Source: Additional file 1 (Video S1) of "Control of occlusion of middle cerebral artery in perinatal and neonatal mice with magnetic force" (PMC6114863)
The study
The authors adapt SIMPLE (Stroke Induced with Magnetic Particles) to P0-7 C57BL/6J pups. Magnetic particles (about 180 nm, iron oxide, PEG-coated) are injected through the superficial temporal vein, and a cylindrical micro-magnet (1 mm long, 1 mm diameter) glued on the intact skull gathers them in the vessel beneath, here the distal middle cerebral artery (dMCA).

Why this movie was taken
It belongs to the experiments with a lower particle dose, in which the magnet is taken off 20 min after injection. It is a single greyscale view through a stereomicroscope of the exposed, transparent skull of a living pup. There is no fluorescent marker; vessels are seen through the skull and aggregated particles look black. The matching figure uses a P3 pup (about 2 g, 15 µg/g particles); that the movie is the same animal is likely but not stated. The round object in the first frame is presumably the magnet. The head is not rigidly fixed, so the view can shift. No clock or scale bar is visible in the supplied frames; frame interval is not given.

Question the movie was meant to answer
What happens to the particles and to blood flow in the dMCA when the magnet is removed?

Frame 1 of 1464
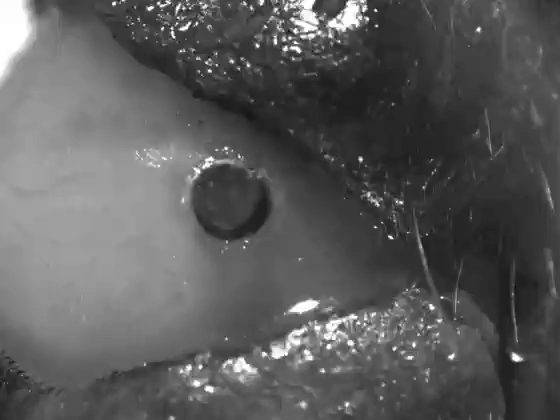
The distal middle cerebral artery of this living pup runs over the cortical surface beneath a thin, intact and still translucent skull. It normally carries blood outward from the base of the brain into branches that feed the lateral cortex, and links with neighbouring arterial territories can partly compensate if it closes. Haemoglobin absorbs light, so vessels should look darker than the pale brain, and packed iron oxide darker still.

The magnet works against this flow: its field magnetises passing particles, which attract one another and are held against the vessel wall despite the drag of the blood. Removing it tests what sustains the plug. If only magnetic force holds it, flow should break it up and carry the particles downstream; if platelets, fibrin or adhesion to endothelium have secured it, it should persist. The PEG coat probably favours release.

At this moment the artery is presumably still in its trapping state, because the round object, very likely the magnet, sits on the exposed skull between the retracted skin edges. It hides the vessel segment that matters, and only faint vessel-like lines show in the surrounding bone window, with no distinct black aggregate. Occlusion is therefore expected from the protocol, but this frame cannot confirm it or show whether blood is moving.

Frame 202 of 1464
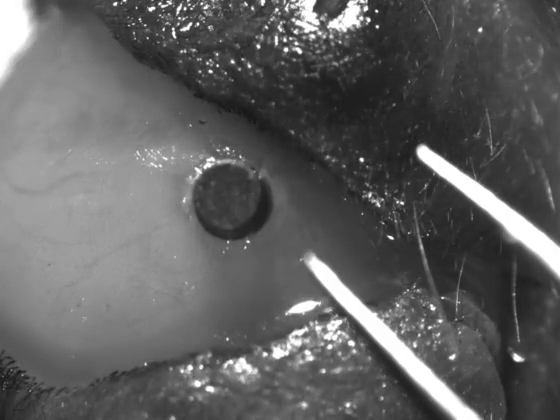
The artery is probably still held in its trapping state: the magnet has not moved from the skull, and the forceps tips now beside it have not yet gripped it. Any particles gathered underneath should therefore still feel the full magnetic force, so this stretch serves as the "before" condition for the release.

Fine, dark vessels can now be traced across the bone window away from the magnet. They still contain blood, but a vessel can stay filled while its flow has slowed or stopped, so this does not show perfusion. Their better definition should not be read as refilling or dilation, because hair and skin texture sharpen at the same time, pointing to image quality.

If the dMCA is blocked, the cortex it feeds is presumably relying on collateral supply. Platelets or fibrin may also have begun to join the plug during the roughly 20-minute hold, but neither can be seen here.

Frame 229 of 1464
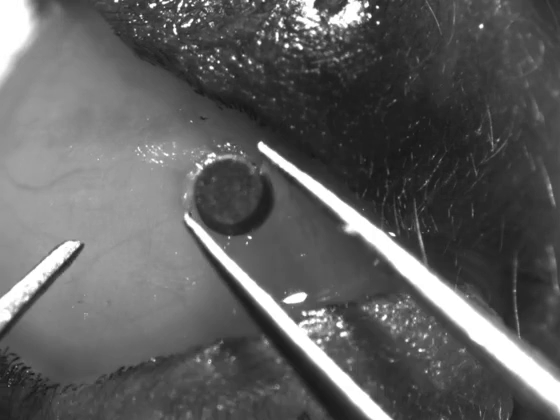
The artery shows no visible response yet, and its trapping state has probably not been broken. The forceps tips now straddle the magnet and a second instrument has come in over the bone, but the magnet has kept its place relative to the surrounding skull and vessels. Magnetic pull on particles falls steeply with distance, so the hold should weaken sharply once the magnet lifts even a millimetre or so. Until then, any plug beneath it is probably still held.

The fine surface vessels away from the magnet keep their course and show no new black material, so there is no sign of particles escaping into them. The bone keeps nearly the same brightness beside the vessels and dims only close to the second instrument, which fits shading and gives no sign of a change in blood volume.

A pup's skull is thin and pliable, and the magnet is glued to it. Prying it off could briefly press or tug on the dMCA, so any early flow change might be partly mechanical.

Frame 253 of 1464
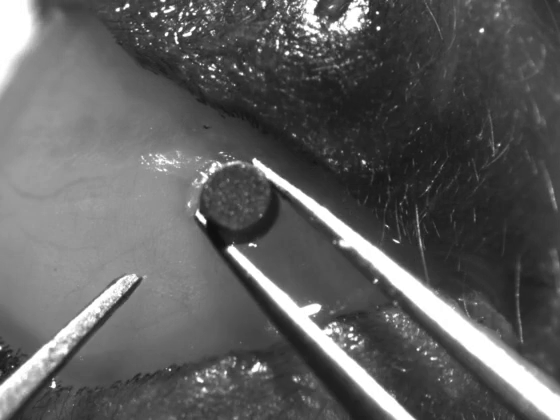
The particles, if trapped as expected, are probably still held, because the forceps have now closed on the magnet without freeing it. The magnet, its rim of glue, the surface vessel away from it and the nearby skin have all shifted by a similar small amount. The head is therefore being nudged as a whole, with the glue bond still carrying the load, so the gap between magnet and artery has probably changed little.

This grip makes the mechanical concern more concrete. Force on the magnet now reaches the pliable skull, and might press on or tug the dMCA before the field is lost. A brief squeeze could slow flow or loosen a weakly packed plug, but the vessel beneath is still hidden, so neither can be judged.

The visible surface vessel keeps its course and remains blood-filled, with no black material appearing in it. That gives no sign of particle escape, though it does not show whether blood is moving.

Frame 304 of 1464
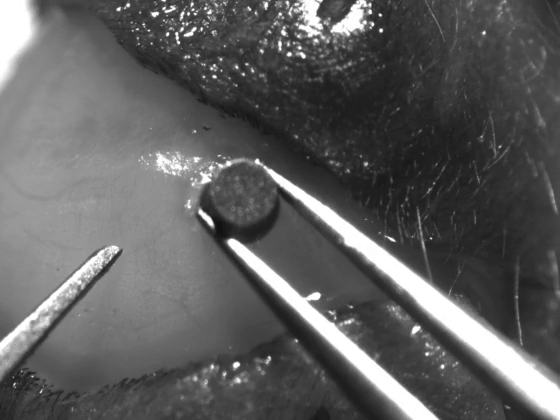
The hold on any trapped particles may be starting to weaken. The magnet has begun to tilt in the forceps' grip: its upper face has shifted by roughly a tenth of its width relative to the glue and nearby skin, exposing more of its side wall, while the glue stays on the bone. The bond is probably starting to yield, unlike the earlier whole-head nudge. A tilt reshapes the field before removing it, so particles under the lifting edge would feel less pull while those near the opposite edge may still be held. A plug could therefore shift or loosen unevenly, but the dMCA segment remains hidden.

The surface vessels away from the magnet keep their course and gain no black material. They look fainter, but blurring of the bone surface suggests lost focus rather than emptying. A tiny dark speck beside them keeps its place on the tissue, so it is not particle debris being carried by blood.

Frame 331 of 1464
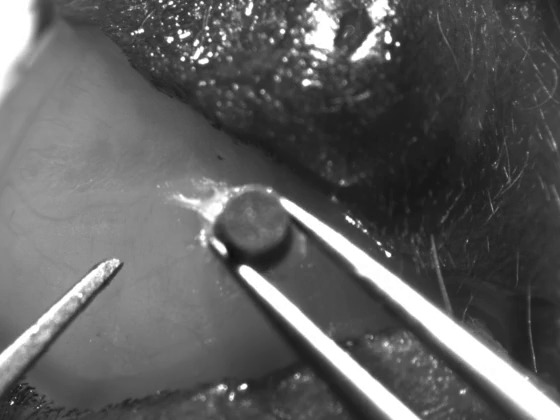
Any particles in the dMCA are probably still held, because the pull is again moving the pup's head more than it is separating the magnet from the bone. The magnet, the skin edge beside it and the skin further away have all shifted together by roughly a third to half of the magnet's width. The magnet's tilt has barely increased, and its glued side still meets the skull. My earlier suggestion that the bond was yielding is therefore weakened: the tilt may partly reflect the changing angle of the head.

With the bond still carrying the load, the gap to the artery has probably changed little, but force continues to reach the thin skull. That could briefly distort the vessel beneath, which remains hidden.

The faint surface vessels away from the magnet keep their branching course and carry no new black material. They are clearer again as focus returns, which supports reading their earlier fading as blur rather than emptying. Neither release nor reperfusion is visible yet.

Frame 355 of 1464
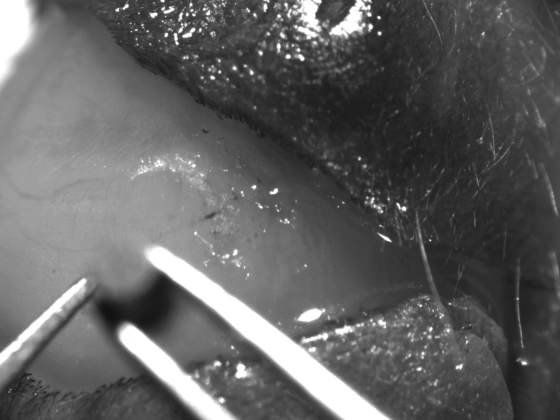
The particles have now lost most of the magnetic force holding them, because the glue bond has failed between these frames. The magnet hangs blurred in the forceps, above the focused bone and nearly two of its own widths to the side of its footprint, which glue residue marks. Any plug must now resist flow mainly through particle cohesion, adhesion to endothelium or clot, although a weak residual pull may remain.

The uncovered skull shows a short, black, elongated streak near the footprint's edge, with a faint vessel-like line leading away from it. This is the first candidate for aggregated particles in the dMCA. An edge position is plausible because a cylindrical magnet's field gradient is steep at its rim, but a surface mark or glue residue could look similar. Staying put or breaking up along the vessel would help to decide.

The surface vessels that remain visible keep their course without new black material, but the magnet and forceps cover most of the line leading from the streak. Particles escaping along it could be hidden, so neither dispersal nor restored flow can be judged yet.

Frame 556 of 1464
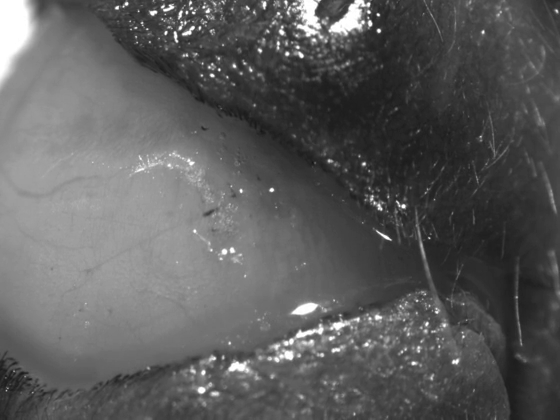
Blood is probably already moving along the artery beyond the candidate plug, although the plug itself holds. With magnet and instruments gone, the black streak keeps its length, darkness and place at the footprint's edge. If it is particles in the dMCA, cohesion, adhesion to endothelium or early clot still resists whatever pressure acts on it; in P3 pups given the same model, other work found platelets and white cells gathered beside such aggregates (PMC8850623).

A vessel continues the streak's line, and dark material travels along it. A compact black speck is there soon after the magnet has gone; in successive views it runs about three streak lengths outward and into a daughter branch. A fainter, longer patch follows, covers about four streak lengths, then slows and settles where the vessel divides. Other dark marks on the bone keep still, so head movement does not explain this.

The speck is probably shed particles; the patch may be loosely dispersed particles or packed red cells. Neither was seen leaving the streak. Movement outward into dividing branches fits an artery, so some blood seems to pass the plug or join beyond it. The vessel has not lastingly darkened or widened, so fuller reperfusion is not shown.

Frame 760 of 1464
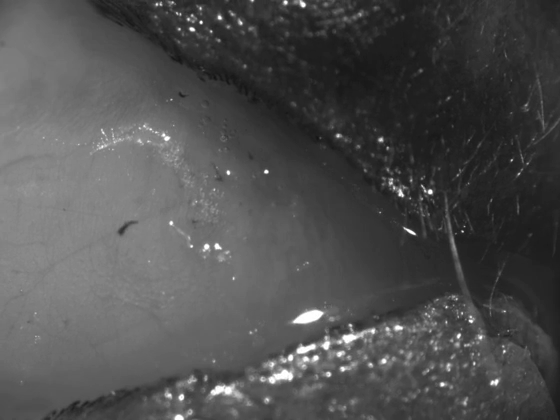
The particle plug has now broken away from where the magnet held it and travelled along the artery. First the dark patch at the distal division splits between the daughter branches and clears, while the black streak stays at the footprint's edge for most of the interval. Then, in two successive late steps of about one and a half of its own lengths each, the streak moves some three lengths along the vessel line, outside the footprint. The glue residue did not move with it, so a mark or residue on the skull, which I had kept open, is now unlikely.

The movement runs away from the gap between eye and ear toward the top of the head, the expected downstream direction in the dMCA. No instrument touches the head as it goes, so arterial pressure probably overcame wall adhesion, while cohesion kept most of the particles together: the mass is still compact, and its curve may follow the lumen. It looks slightly longer, perhaps because glue residue had covered its tail.

A small black speck also appears on a faint side branch ahead of the plug as it starts to move, then lies about two plug lengths further along. Blood is therefore probably flowing there, but the plug may still obstruct the main vessel, so full reperfusion is not shown.

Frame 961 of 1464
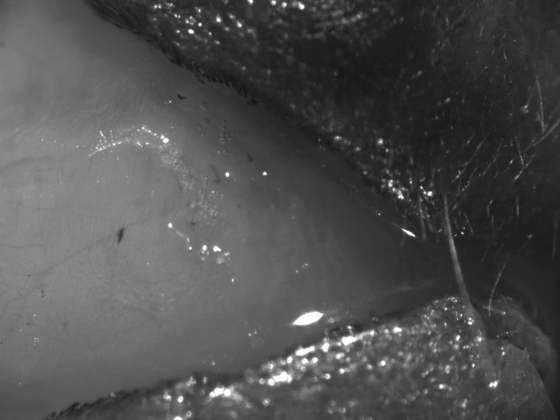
The plug has caught at what looks like a branch point of the artery and is shedding particles that blood carries onward, so the blockage is probably partial. Early in this interval the curved mass loses its trailing arm and becomes a shorter, spindle-shaped clump. It then stays almost in place, turning toward a faint branch leaving the main vessel, and by the end has lost about a third of its visible area. Clumps often lodge at forks because the daughter vessels are narrower; here, part of the mass may be pushed into one branch while blood slips past along the other.

Fragments travel by two routes. Some run along the main vessel to its next division, five to six clump lengths away, pause there, and then enter its daughter branches. Others move in steps along the separate faint side branch, one after waiting close to the clump. Their detachment was not seen, but the clump's shrinkage fits erosion by shear, with fragments rolling and briefly sticking.

The main vessel beyond the clump also darkens by about a third midway and then fades back. That is probably a passing cloud of fine particles, since lasting refilling should have stayed. Flow speed cannot be judged.

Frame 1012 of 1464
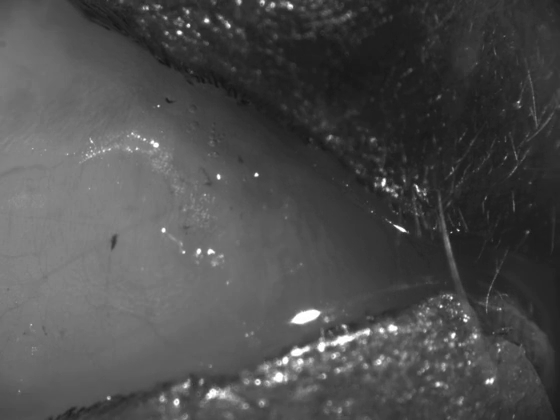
Blood is probably still moving past the lodged clump, though slowly or intermittently, because the particle fragments beyond it keep advancing while the clump itself stays caught. The most distinct fragment, now in one daughter branch of the next division, has moved on by roughly two clump lengths relative to the skull, in at least two increments. A fainter one has gone about one clump length along another daughter branch. The clump's own small displacement is shared by the glue residue and skull, so it reflects head movement.

This strengthens the reading of the specks as particles inside vessels, since surface debris would stay fixed to the bone. Freely suspended fragments in a well-perfused artery should clear quickly, so these are probably rolling, sticking briefly to endothelium or being carried by weak flow, although the time between views is unknown.

The clump keeps much the same size and lies along a faint branch, consistent with partial wedging. Full reperfusion remains unproven.

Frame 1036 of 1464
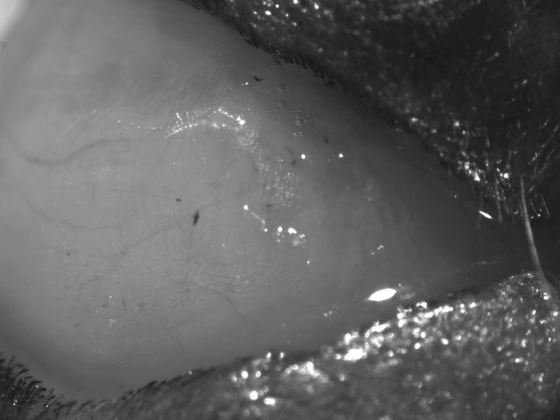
The lodged clump has held its place through a large repositioning of the head, while a new black fragment has appeared about one to two clump lengths from it. The clump keeps its position relative to the glue residue and much of its spindle shape, so moving the head did not dislodge it, and it is probably wedged or stuck to endothelium.

The new fragment sits on the faint side branch that carried earlier fragments, where the line was clear before. It may have been shed from the clump, which looks about a tenth smaller, or have arrived late from upstream. Its path was not seen, so debris landing on the skull is not excluded; later movement along the branch would settle this.

The recognisable distal specks have moved only slightly, so the advance I described is not continuing steadily, which fits weak or intermittent flow. More downstream cortex is now in view, with blood-filled vessels and a few specks, but their exposure comes from the head movement and does not show reperfusion.

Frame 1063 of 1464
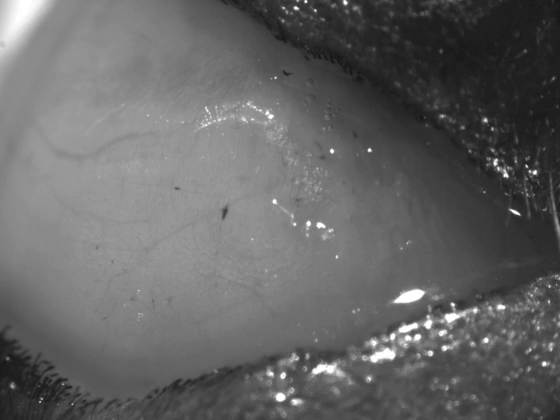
Blood is probably still moving through the side branch near the fork, because the fragment that appeared in the last interval has now travelled further from the lodged clump. After allowing for the head shift shared by clump, glue residue and skull, it has advanced about two clump lengths, to about three from the clump, along the same faint line. Movement along such a line was the test I set, so debris on the skull is now unlikely; a particle fragment carried by blood fits better.

Flow or particle transport seems uneven between branches. The fragments in the daughter vessels further out have only crept forward, probably sticking to endothelium or wedging in narrow lumens. A few other dark spots have not moved at all, but these were already there before the magnet came off, so they are probably marks on the bone or skin debris, not particles blocking small vessels. The clump also stays put, with no clear loss of size, so it may still partly obstruct its own branch. This supports local, partial reperfusion, but not recovery across the whole dMCA territory.

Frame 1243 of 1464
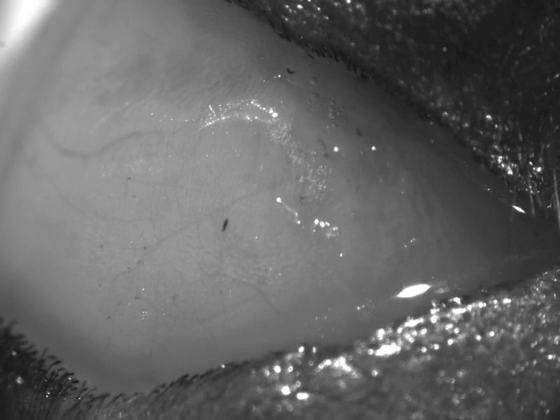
Cohesion and wall adhesion in the lodged clump are giving way further, and blood is probably pushing it deeper into its branch. Measured against the glue residue, the clump holds almost still for most of this interval. It then narrows suddenly, losing about a fifth of its visible area, and slips about one clump length away from the fork, along its own axis.

As it narrows, a small speck appears on the main vessel line beyond the fork, a second soon follows, and by the end the two lie in different daughter branches of the next division. They were probably shed by the clump, though their origin was not seen. The earlier fragment advances roughly three clump lengths along the side branch, with pauses, and splits on the way; a small piece now rests beside its track.

Fragments in the more distant branches have also crept onward rather than staying wedged. Particles are therefore advancing along several lines beyond the fork, which broadens the evidence for partial reperfusion. Long pauses and the clump itself suggest that flow in some branches is still hindered.

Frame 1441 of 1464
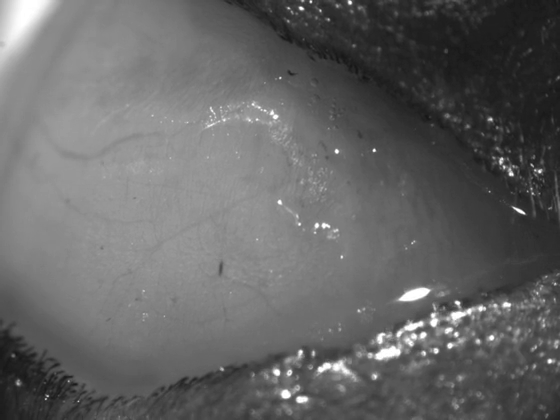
Blood is probably still driving the particle clump deeper into its branch, now as a repeated advance that slows. Measured against the glue residue, the clump travels nearly three of its own lengths away from the fork, most of a length at first and then in smaller steps. It stays slender and aligned with the vessel, so cohesion still holds while adhesion to endothelium yields repeatedly; a narrowing lumen may explain the slowing. Specks run ahead of it, and the branch there darkens early and then partly fades, which fits particles or packed red cells being pushed forward.

Of the two specks in the daughter branches of the main vessel, one moves out of sight. The other can be followed along its branch, then turning until it reaches the line of a second surface vessel, where it grows faint and stops. It may have entered that vessel or lie beneath it. The fragment on the side branch waits for most of the interval, then moves on and fades late, leaving a small piece behind it fixed.

Transport therefore continues in several branches, strengthening the case for partial reperfusion once the magnet is removed. Residual obstruction remains, and restored flow across the whole territory is unproven.

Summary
The distal middle cerebral artery carries blood outward over the lateral cortex. Magnetic force can hold iron oxide particles against that flow; once it is removed, retention depends on cohesion, wall adhesion, wedging or clot.

Times are frame numbers, because the interval is unknown. The movie is a series of still views, each held for about 25 frames, so steps between views are not speeds.
- Frames 1–331: The magnet stays glued to the skull and hides the plug.
- Frame 355: The magnet is off and a black streak is uncovered.
- Frames 379–634: The streak stays, but a speck and then a dark patch travel along the vessel beyond it.
- Frames 733–760: The streak moves downstream in two steps, identifying it as a mobile particle plug.
- Frames 784–961: The plug shortens, loses about a third of its visible area and catches at a fork, while fragments run along the main vessel and a side branch.
- Frames 1012–1063: Fragments advance while the clump stays lodged.
- Frames 1189–1441: The clump narrows, slips into a branch and advances in slowing steps; shed specks spread into further branches.

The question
The movie answers clearly what happens to the particles and only partly what happens to flow. Removing the magnet does not release the plug at once. Particles move beyond it early, while the plug holds through frame 709, then travels, lodges near a fork and sheds fragments. By frame 1441 the main clump is deep in a branch and some fragments have gone, while others remain.

This transport implies blood movement, so partial reperfusion is likely. The vessel beyond the plug darkens only briefly, with no lasting refilling visible. Occlusion before removal was never seen directly, flow speed was not measured, and the clump may still obstruct its branch. Full recovery across the territory is therefore unproven.

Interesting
1. Movement beyond the plug before its release. Dark material travels outward along the vessel from frame 379, yet the plug stays until after frame 709. Blood may leak past it or join from a side vessel, so the plug may never have sealed the lumen after removal. The movement is clear; its source is not. Adhesion, residual magnetisation or early clot could hold the plug; in related P3 pups, platelets and white cells gathered beside particle aggregates (PMC8850623). Laser speckle imaging through the removal, with antiplatelet treatment, would separate these.

2. Secondary embolism at a fork. The clump enters a branch and advances in steps (frames 1189–1441). Removing the magnet may move the blockage before clearing it, giving downstream cortex a later ischaemic period. Relocation is well supported; ischaemia is untested. Flow imaging of each branch, followed by histology, would test it.

3. Uneven clearance between branches. Fragments pause at divisions, split and take different daughter vessels, and one reaches the line of a second surface vessel and stops there (frames 1390–1441). Branches may differ in flow, diameter or collateral pressure. I am confident of uneven transport, but not of its cause. Two-photon measurement of red-cell velocity with labelled particles could resolve it.

